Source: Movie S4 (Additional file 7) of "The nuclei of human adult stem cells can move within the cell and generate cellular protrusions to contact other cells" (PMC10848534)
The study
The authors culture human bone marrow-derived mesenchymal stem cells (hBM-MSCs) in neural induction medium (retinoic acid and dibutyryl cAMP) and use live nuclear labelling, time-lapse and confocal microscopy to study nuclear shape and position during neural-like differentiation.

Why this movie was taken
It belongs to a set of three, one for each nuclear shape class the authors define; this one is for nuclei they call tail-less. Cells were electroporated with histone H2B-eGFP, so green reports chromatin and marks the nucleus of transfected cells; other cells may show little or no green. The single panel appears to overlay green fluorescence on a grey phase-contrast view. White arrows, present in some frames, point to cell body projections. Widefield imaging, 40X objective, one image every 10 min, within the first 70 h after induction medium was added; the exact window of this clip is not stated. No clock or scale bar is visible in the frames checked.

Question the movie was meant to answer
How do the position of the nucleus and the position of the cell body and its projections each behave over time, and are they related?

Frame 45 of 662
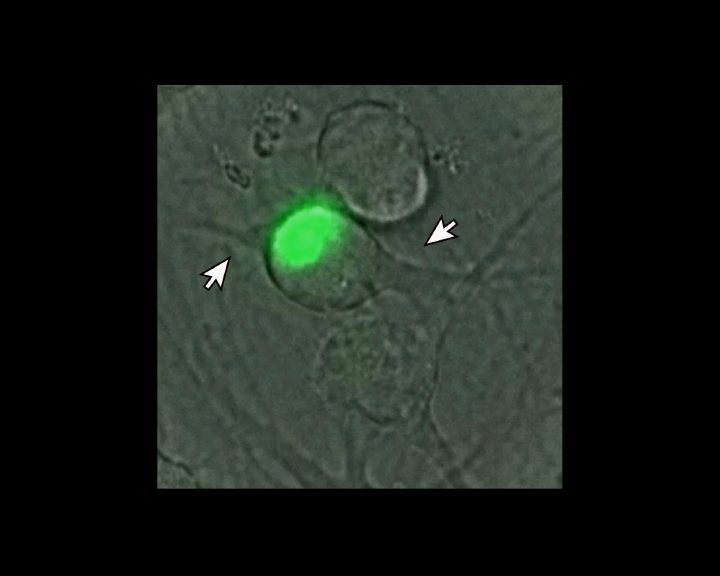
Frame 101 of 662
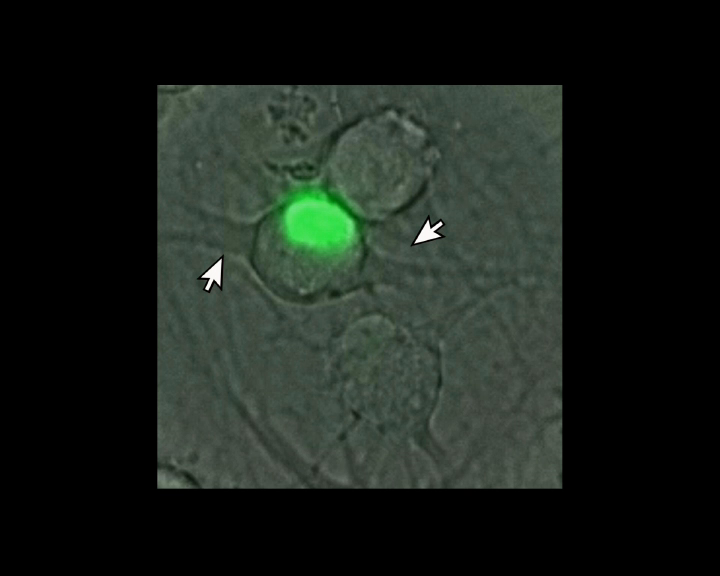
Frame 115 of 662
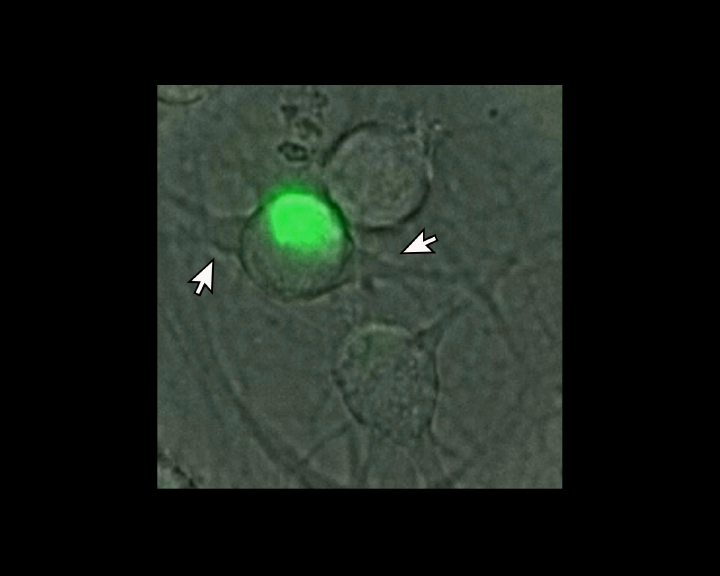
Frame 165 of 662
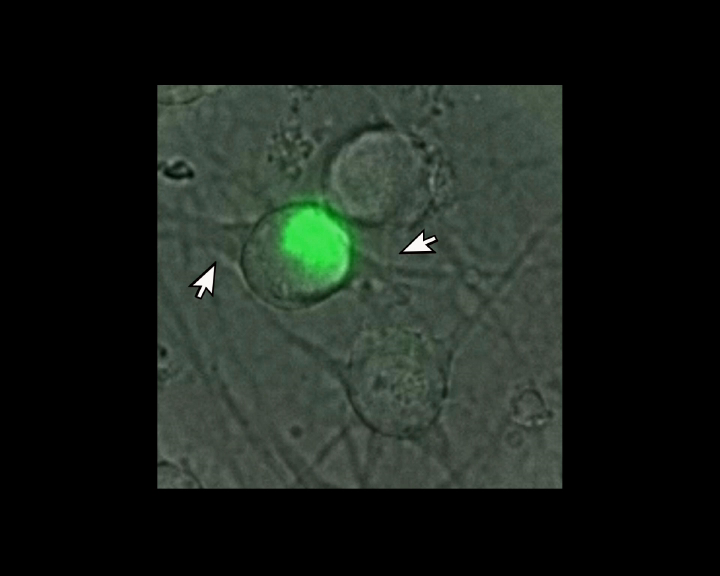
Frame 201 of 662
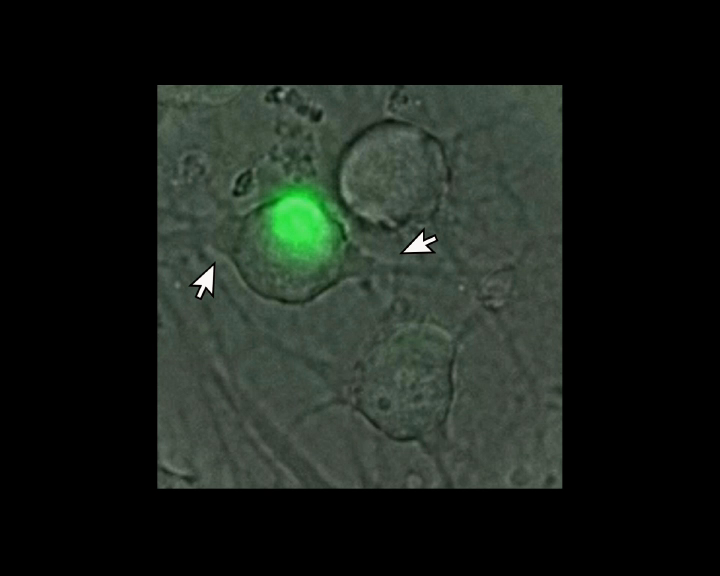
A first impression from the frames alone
Nuclear shape and sharpness recur with orbital position, suggesting a tilted orbit or a position-dependent mechanical environment. Seen: on the neighbour's side the nucleus is broad with a soft halo toward the cytoplasm on both passes (about 57-132 and 527-583). On the main-projection and lower-cell sides it becomes a sharper crescent or cap with a hollow and beak on both passes (about 320-377 and 602-659). Inference: if only a structure travelling with the nucleus indented it, the shape should not depend so much on location. The orbit may be tilted, so the nucleus rises out of focus on one side and lies flatter on the other, or that part of the cell may be thinner or stiffer. This is a different explanation from the earlier idea of a co-travelling indenting organelle.

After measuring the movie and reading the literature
Circling nucleus repeats its outline, not its sharpness
In one rounded stem cell filmed for about 1.7 turns of its nucleus, the outline was smooth at the top and hollowed toward the lower right or bottom on both turns, but edge sharpness did not repeat, and with a single repeat in one cell neither a place-dependent rule nor its cause is shown.

The decisive tests are missing: no z-stack exists to measure tilt or thickness, and this is one cell with one revisit per sector. What follows is about that cell.

The labelled nucleus travels clockwise along the margin of a rounded, induced mesenchymal stem cell. The clip holds 106 real images and 1.73 laps.

Seen: outline recurs in part. At the top the nucleus is smooth on 2 of 2 passes (solidity 0.978, 0.979), and toward the lower right or bottom a hollow appears on both (0.948, 0.945). Angle explains 73% of area and 49% of solidity variance beyond time. But the two hollows are not at quite the same angle, the laps match better when shifted 20-30 deg, the projection side is hollow on one pass and smooth on the next, and hollows also occur at left.

Seen: sharpness does not recur. At the top, the cytoplasm-facing edge widens from 14 to 27 px between laps while the outer edge sharpens from 13.2 to 10.8 px; lap-to-lap correlation of inner width is -0.06.

Inferred: a lasting cup that tips variably as it travels is my best guess, about 0.45. In unsaturated Movie S8, one other tail-less cell, the hollow moves round with the nucleus in all eight sectors. Its brief compact views are smaller and brighter with nearly constant summed light, and area and brightness anticorrelate weakly (-0.27). Tipping predicts this; so does compaction. Confocal figures show caps and wedges.

Evidence against that guess: distance from cell centre does not predict solidity; in the main cell smooth views are larger, in S8 smaller; and doubled gain with clipping and mild blur can produce a fairly similar one-sided soft edge (22 versus 10-12.5 px), although with too large an area. S8 shows no dependence of shape on position, but injected effects of the size seen here were usually missed, so it does not refute a place-dependent rule. Movie S5's tailed nucleus stays bent in 73 of 73 images round about one lap, which only shows that bends can persist.

A fixed tilted orbit or a fixed thin or stiff zone thus remains possible for this cell, but neither alone explains the lap-to-lap change in sharpness. Chance alignment of slow shape change is the strongest rival. Position dependence does not argue against a travelling indenting structure.

The source paper reports circling, shape switching and z-plane changes and shows this cell in Fig. S3A, without comparing laps. The group's 2022 paper, opened in part, already described kidney-shaped nuclei moving around the cell. What is left as new is a small, unreplicated lap comparison. Z-stacks over several laps in several cells would settle it.

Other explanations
(1) Slow shape change lining up with angle by chance over 1.7 laps: about 0.20. For: one revisit, non-best zero shift, secular area fall. Against: 0 of 88 shifted or reversed series match the angle fit for area or solidity, though these are few independent tests.
(2) Fixed tilted orbit repeating each lap: about 0.10. For: area r 0.82, outline r 0.48. Against: inner-edge width r -0.06, sharp and soft edges swap at the top between laps.
(3) Fixed thin or stiff zone, or contact with the upper neighbour: about 0.10. For: smooth at the neighbour side on 2 of 2 passes. Against: still smooth away from it at 573-603; hollows at left. Untested: no perturbation or 3D.
(4) Display clipping/exposure or defocus: about 0.10 as main cause of sharpness changes. For: green is clipped; gain x2 plus blur makes a one-sided soft edge near the observed one. Against: it raises area to 3450-3630 px, whereas observed area at 527-570 is 2870; it does not reach 25-27 px in the two crescents tried; background sharpness is unrelated to inner width (0.11, p 0.25).
(5) Co-travelling indenting structure: compatible with the leading account, not an alternative; untested (no marker). The reader's argument that position dependence counts against it does not follow, since tipping can hide a lasting hollow.
(6) Other or mixed: about 0.05.

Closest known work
Nearest: PMC9712539 (same group, Sci Rep 2022; selected passages opened): nucleus becomes peripheral and kidney-shaped, then moves rapidly around the cell. Same phenomenon; the passages read do not test shape against position. PMC10848534 (source; opened): same cell, circling and shape switching, z-plane changes for tails and lobes. Left as new: only the lap-to-lap comparison of outline and sharpness in one cell.
Search summaries only, not opened: PMC3972233 (nuclear oscillation in glioma cells on patterns); PMC6563141 and PMC4177564 (nuclear deformation with confinement or spreading); none is listed as an orbiting nucleus.

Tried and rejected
Automatic circle fit of the cell failed, replaced by hand-marked centres with jitter test. Distance-from-centre tilt test: no relation to solidity. Focus test by background sharpness: no relation. S8 angle test: no dependence (solidity R2 0.11, null median 0.10; area R2 0.29, fraction of null at or above 0.10), but when a cosine of the main cell's size (0.0135) was bracketed by injected effects, 0.010 was found at p<0.05 in 1 of 8 phases and 0.015 in 3 of 8; 0.020 in 4 of 8, so S8 cannot exclude it. S8 position was inferred from the hollow itself because S7 and S8 crops did not align after decoding. My first draft said clipping could not mimic the soft edge; the simulation table partly contradicts that and the claim is withdrawn. Literature search for nuclear tilt found nothing relevant.

